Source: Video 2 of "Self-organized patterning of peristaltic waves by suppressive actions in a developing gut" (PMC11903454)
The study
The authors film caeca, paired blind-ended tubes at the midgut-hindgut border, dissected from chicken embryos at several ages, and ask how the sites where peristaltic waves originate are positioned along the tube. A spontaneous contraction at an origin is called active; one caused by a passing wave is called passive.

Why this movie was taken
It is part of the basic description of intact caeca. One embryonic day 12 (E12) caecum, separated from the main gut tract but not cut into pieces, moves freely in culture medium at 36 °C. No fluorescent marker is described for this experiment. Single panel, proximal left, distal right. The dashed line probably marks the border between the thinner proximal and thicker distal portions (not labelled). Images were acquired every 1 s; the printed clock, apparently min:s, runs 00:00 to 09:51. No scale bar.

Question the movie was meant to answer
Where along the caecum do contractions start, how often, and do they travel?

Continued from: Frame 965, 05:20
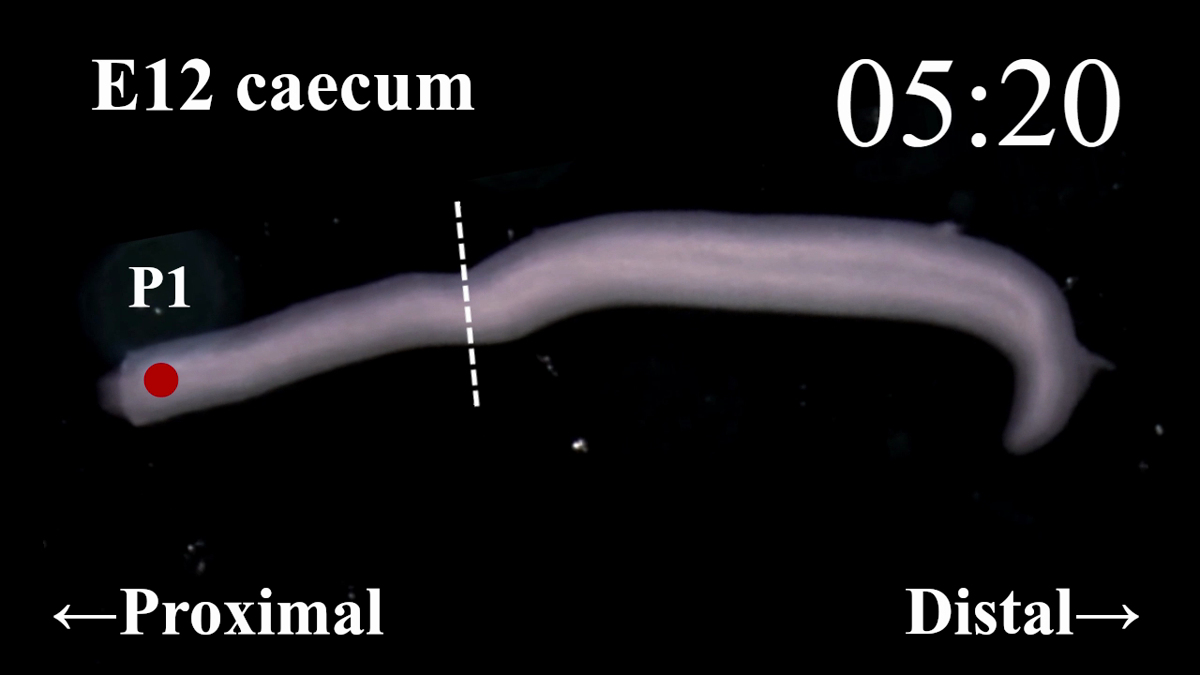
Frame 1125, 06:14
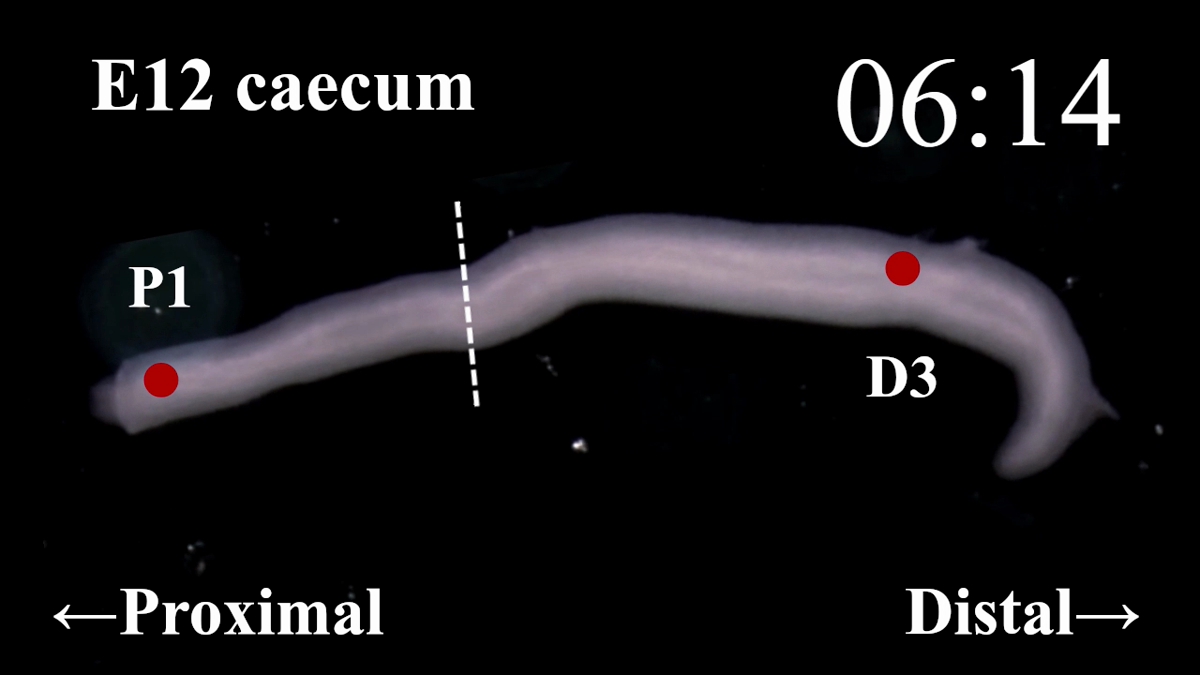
The caecum's fifth wave fails at the border, and a second origin then fires in the distal portion. The P1 ring stops just beyond the dashed line at about 05:22–05:24. No swing follows, and the shaft stays smooth. Nothing opposed this wave, so the border itself can block conduction, perhaps because slender muscle must excite a thicker sleeve.

At about 05:55 a ring of circular muscle tightens at the site the authors mark D3. No constriction arrives there first, so this is an active contraction. It splits in two: one ring runs toward the hook, reaching it by about 06:05 as the tip curls, and a deeper one runs proximally at about the pace of the P1 waves. Muscle that conducted distally can thus conduct in the reverse direction too. Muscle at D3 is tight again from about 06:05, without sending a further clear ring.

P1 fires at about 06:10. By 06:14 its ring is about a third of the way to the border, while the D3 ring is in the bend just beyond it and starts to swing the shaft toward the hooked side. The two are closing on each other.

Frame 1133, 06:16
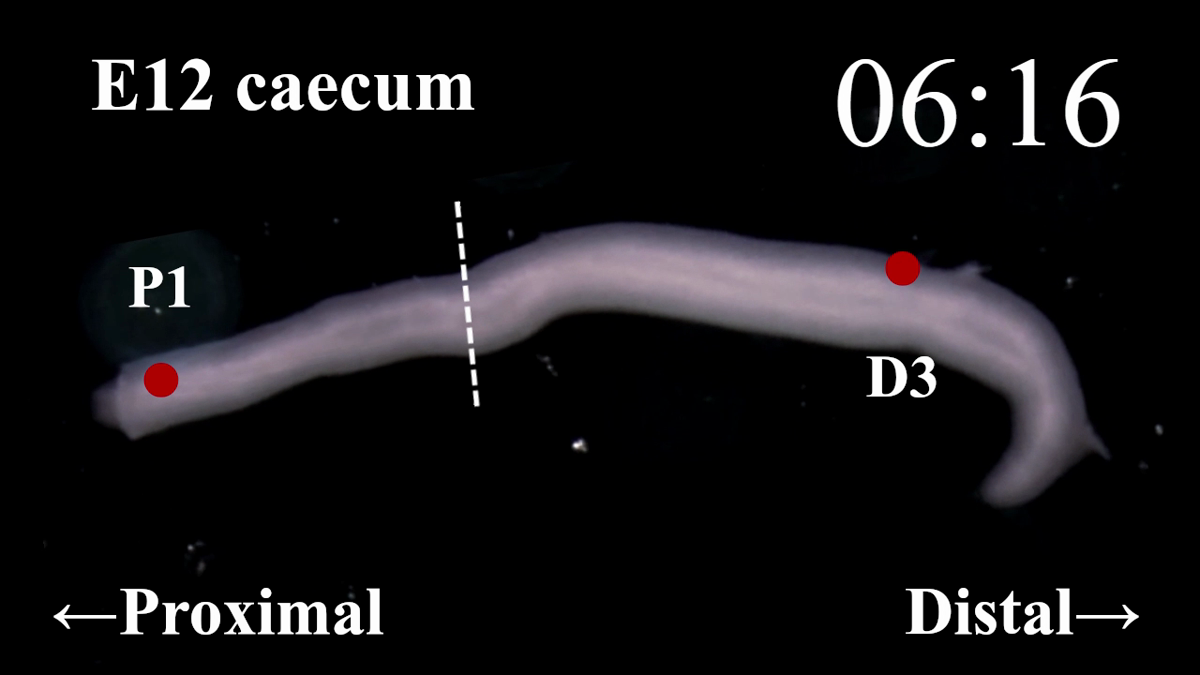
The caecum's two waves draw nearer to each other. The ring from D3 is travelling proximally through the bend just beyond the border, and the ring from P1 is travelling distally through the proximal portion. In these two seconds the gap between them shrinks, but several tube widths still separate them, so they have not met.

The thick shaft swings quickly toward its hooked side, with little movement near the border and most at the blind tip. This is the movement seen whenever a ring passes through the bend, and here the ring comes from the distal side. The swing therefore reports constriction of the bend, whichever origin sent it, and the direction of travel hardly matters.

At D3 the indentation is carried with the tissue and keeps its depth, so muscle there remains tightened locally after sending its rings away. The mark now sits at the wall's edge because it is fixed in the image. The proximal wall is uneven because the P1 ring is passing along it.

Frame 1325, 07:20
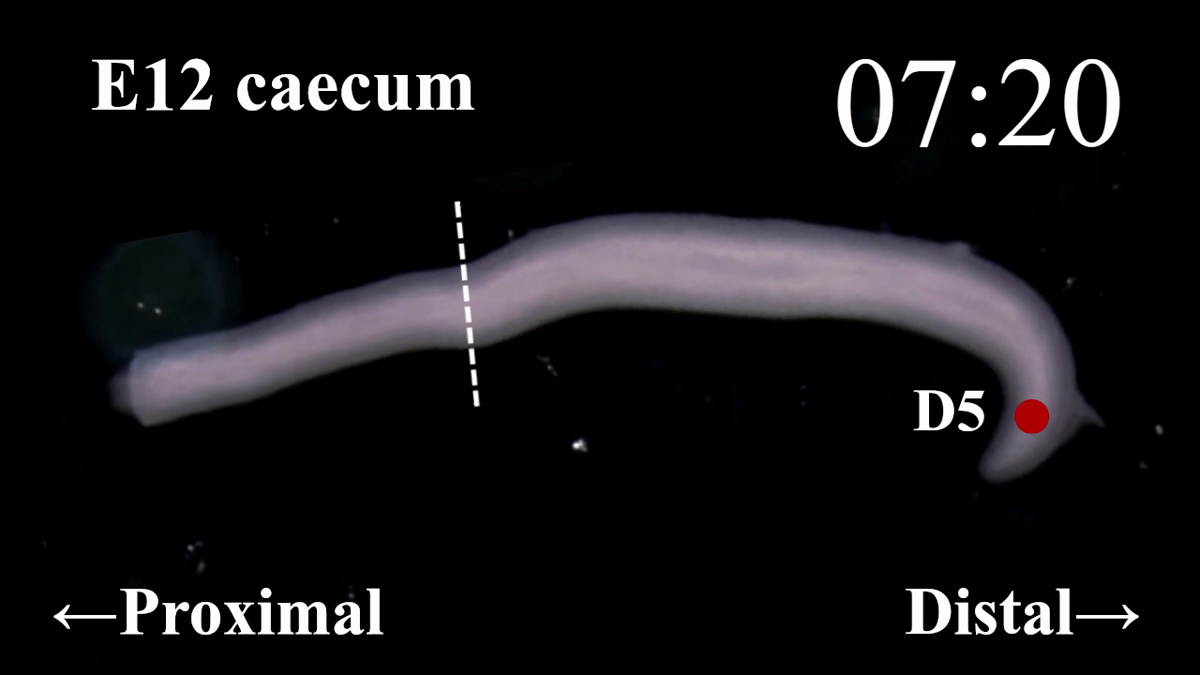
The caecum's opposing waves both end at the border. The ring from D3 stops just distal to the dashed line at about 06:20–06:22, and the ring from P1 stops just proximal to it at about 06:26–06:28. Their stopping points lie less than a tube's width apart. They do not merge in one instant, but neither goes on into tissue the other has just excited. Refractory muscle would explain this, and opposing waves in embryonic chick gut are known to cancel when they meet (PMC5319669). Poor conduction at the border itself, where the fifth wave failed alone, may have helped.

The lingering dent at D3 eases by about 06:38, the shaft swings back, and the tube is quiet for about half a minute.

At about 07:06 a third origin, D5, fires in the hook, and the tip curls inward by some fifteen degrees. No ring reaches it beforehand, so this is an active contraction. A ring leaves it toward the proximal end, passes the D3 site at about 07:17 and is in the thick shaft by 07:20. D3 is thus activated passively this time.

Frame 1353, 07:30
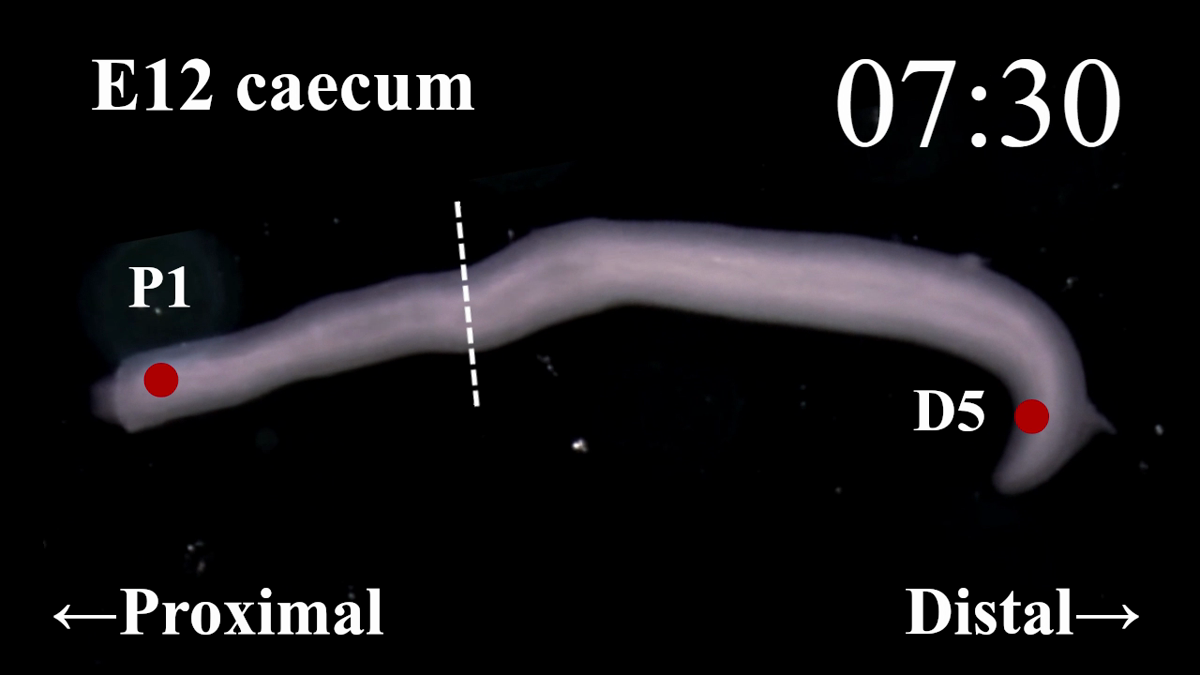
The caecum again carries waves from both ends. The ring from D5 runs proximally along the thick shaft, from just beyond the D3 site to near the bend by 07:30, and it deepens slightly as it goes, to about an eighth of the tube's width. The slimmer shaft near the bend at 07:30 is this ring. Distal muscle therefore conducts towards the proximal end over most of its length.

P1 fires meanwhile, marked at about 07:22, with its ring leaving the cut by about 07:25. This is a little over 70 s after its sixth firing. By 07:30 that ring is more than a third of the way to the border and the wall behind it is slim, so the margins look uneven. The cut end moves outward just after the squeeze, as it did with earlier P1 firings.

The rings now approach the border from opposite sides. The tip has opened a little since D5 fired, as the muscle there relaxes, although its mark is still shown.

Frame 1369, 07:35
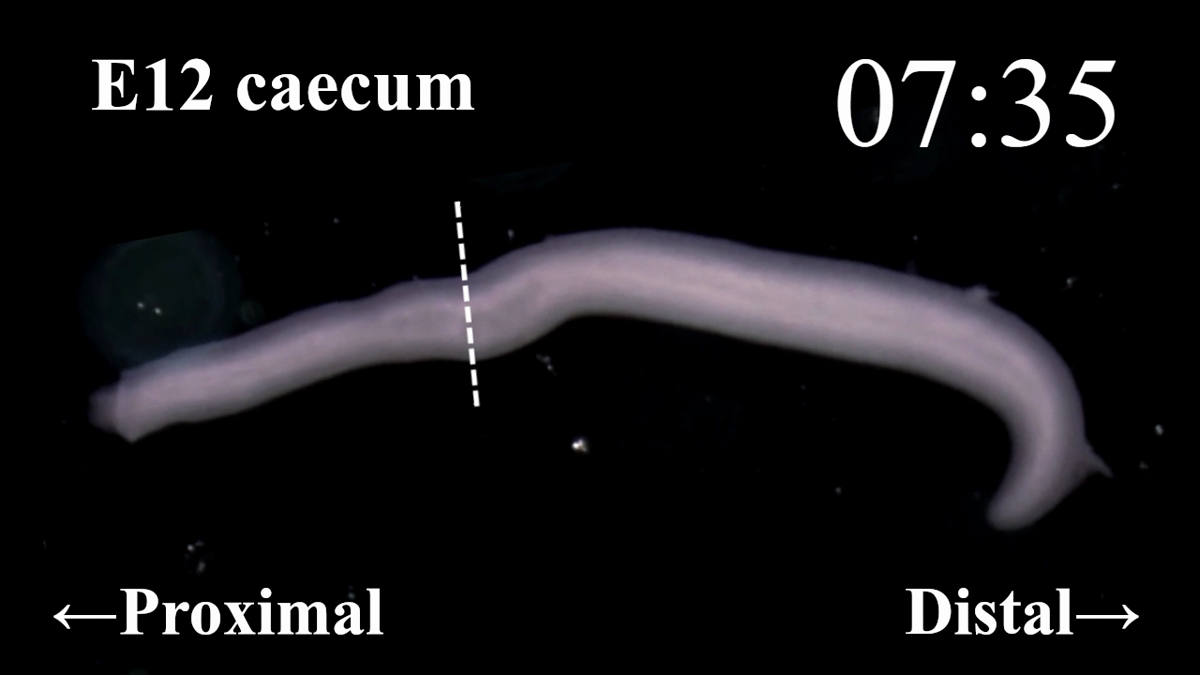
The caecum's two waves close on the border from opposite sides. The P1 ring moves distally through the proximal portion, from about 40% to 70% of the way to the dashed line: the wall behind it is slim and the step ahead of it shifts toward the border. The D5 ring moves proximally into the bend just beyond the border, which closes its inner side. The gap between them is roughly halved in five seconds.

The thick shaft swings toward its hooked side while the D5 ring is in the bend, as it did when the D3 ring passed proximally and when P1 rings passed distally. The hook is carried along. The shaft beyond D5's ring refills as its muscle relaxes, which explains why it looks fuller than at 07:30.

Both marks are removed together at about 07:32, the P1 mark after only about 10 s, while both rings are still travelling at full depth. The marks therefore record where and when waves start, and they do not follow the contraction.

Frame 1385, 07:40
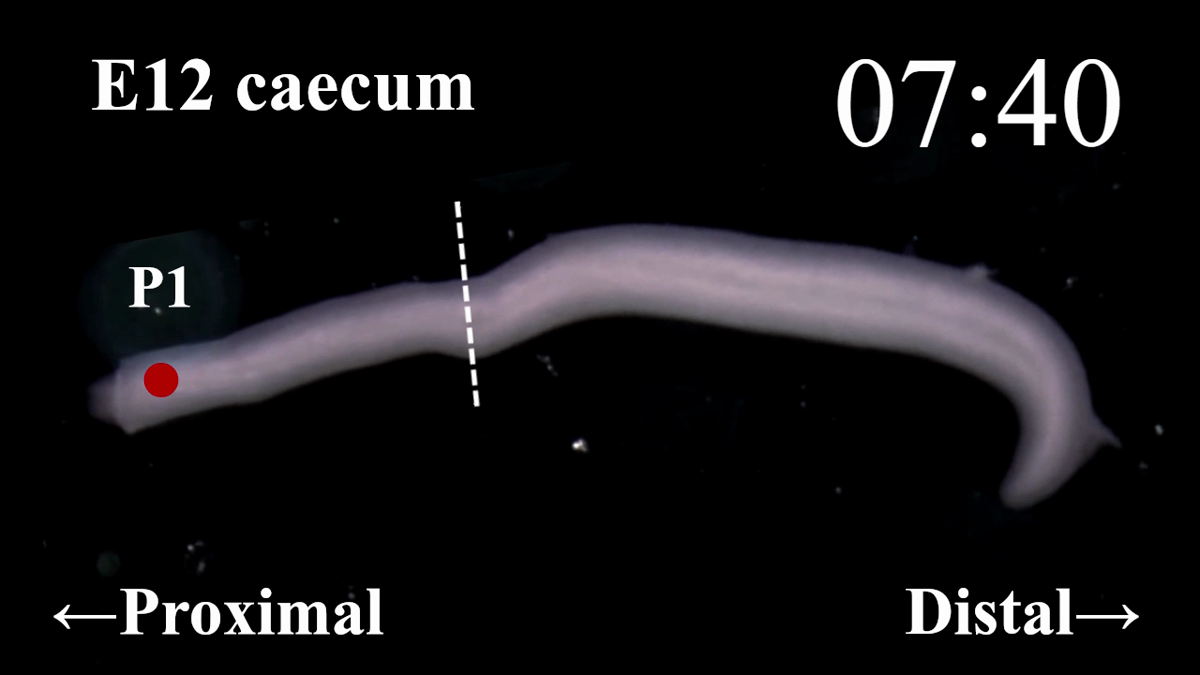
The caecum's two waves arrive at the border together. By 07:40 the P1 ring lies just proximal to the dashed line and the D5 ring just distal to it, less than a tube's width apart, both at full depth. The notch beside the border is this narrowing from two sides. If the usual rule for excitable muscle holds, neither should pass, since each is about to meet tissue the other has just excited.

The shaft holds still, then swings back from its hooked side as the D5 ring leaves the bend and the bend opens. This again ties the swing to where the constriction is.

P1 fires once more at about 07:36, only about 12 s after its last ring left. A separate ring is visible beside the cut by 07:40, so this is a second wave rather than a continuation of the first. It follows into muscle that contracted only a short time before, so its ability to travel will show how quickly the proximal wall recovers.

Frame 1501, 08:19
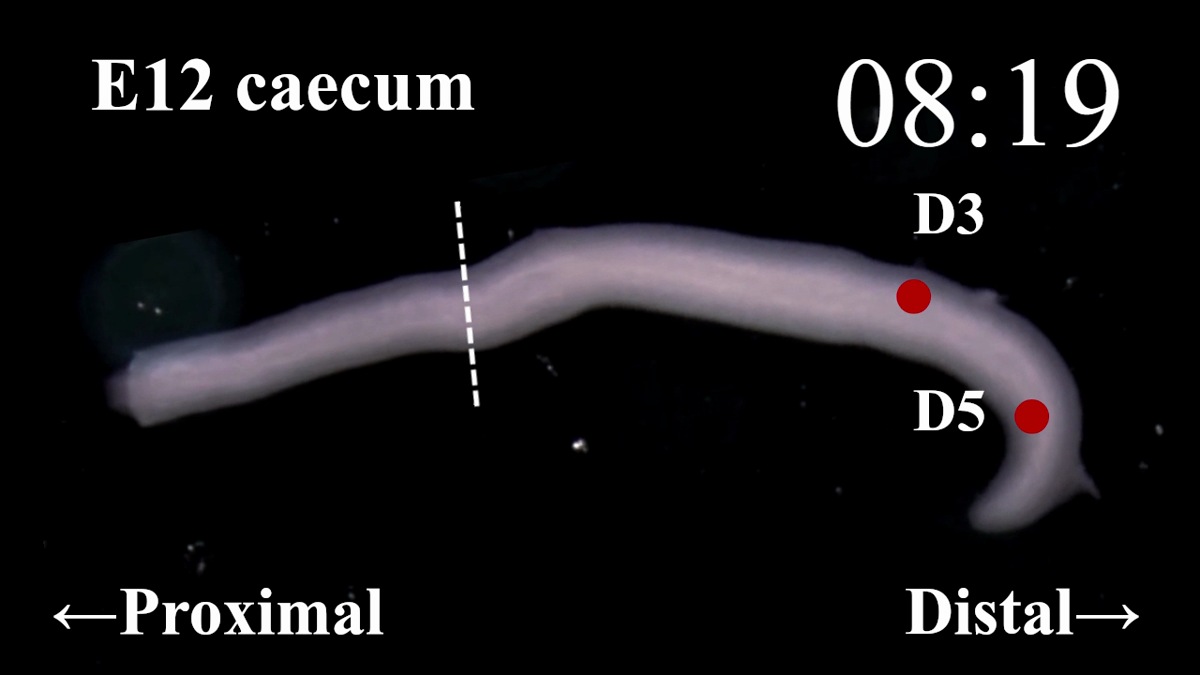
The caecum shows a collision, then a failed wave, then two distal firings. At about 07:41–07:42 the rings from P1 and D5 merge at the border and both disappear, as expected when each meets refractory muscle. P1's following ring, close behind, moves at only about two-thirds of the usual pace and dies at about 07:52, little more than half-way to the border. Proximal muscle has probably not recovered from its contraction less than 20 s earlier.

D5 fires again at about 07:54, roughly 48 s after its first time, and the tip curls quickly inward. Its ring runs proximally, passes D3 at about 08:03 and the middle of the thick shaft at about 08:11, and is entering the bend by 08:19 at full depth.

D3 then contracts at about 08:13–08:15, ten seconds after that ring passed it. No other ring arrives there, so this looks like an active contraction, though closely following one. Its dented margins at 08:19 mark a short branch toward the proximal side and another toward the hook. The shaft starts to swing toward its hooked side as the D5 ring reaches the bend.

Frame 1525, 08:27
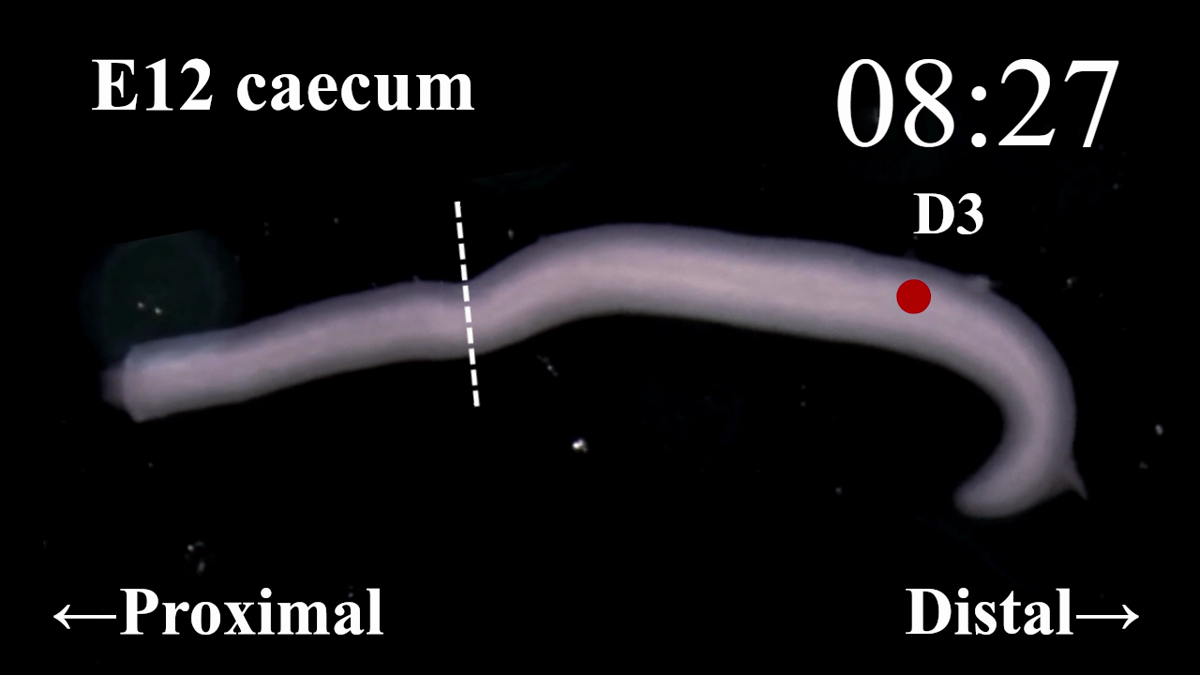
The caecum's second D5 wave reaches the border from the distal side. Its ring passes through the bend, where the shaft swings toward the hooked side until about 08:22, then leaves it, so the shaft swings back, and by 08:27 the ring lies at the dashed line. The notch in the upper margin there, with P1 unmarked, is this proximally travelling contraction.

The D3 contraction spreads unequally. Its proximal branch dies by about 08:22 within less than a tube's width of its origin, where muscle had contracted in the D5 wave only some 15 s before. Its distal branch runs into the hook by about 08:27, and the tip curls further. Muscle in the hook fired earlier than the shaft in that wave, so it had longer to recover. Refractory muscle therefore decides where a wave can go, and turns one origin's output to one side.

The dents at D3 soften as local muscle relaxes, while its mark stays on. D5's mark is removed by about 08:20, long after its ring left the hook.

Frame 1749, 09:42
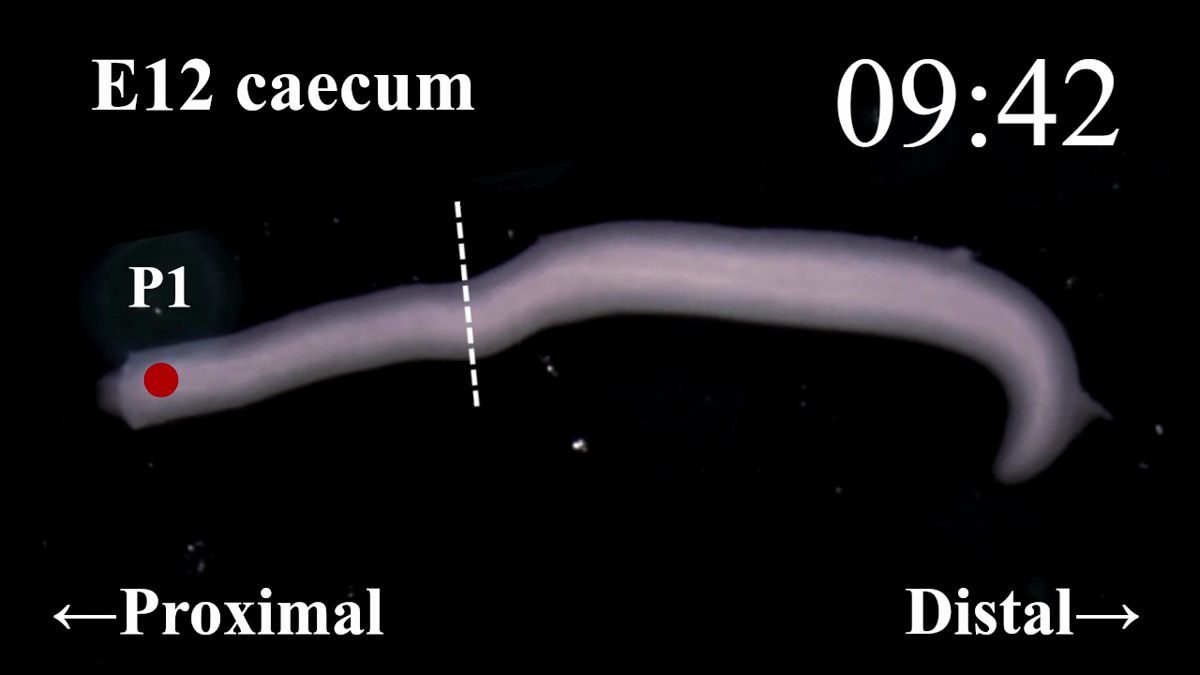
The caecum's D5 wave crosses the border and runs to the cut end, so one wave travels the whole tube from the hook to the proximal end. The ring enters the proximal portion at about 08:28, keeps its depth, and reaches the cut by about 08:43, some 50 s after leaving the hook. P1 is contracted passively this time and is not marked. The cut end is pushed outward as the squeeze arrives, just as it is when P1 fires itself.

The tube is then quiet for about 35 s, with smooth margins throughout. P1 fires actively at about 09:20, some 36 s after that wave passed it, about the same delay as between its second and third firings. The passive contraction probably reset P1, so the 100 s since its own last firing overstates its resting interval.

The new ring crosses the border at about 09:38 and by 09:42 is in the bend, still at full depth. The shaft first swings away from its hooked side as the ring reaches the border. The tip uncurls slowly through the interval as tone left by the distal firings fades.

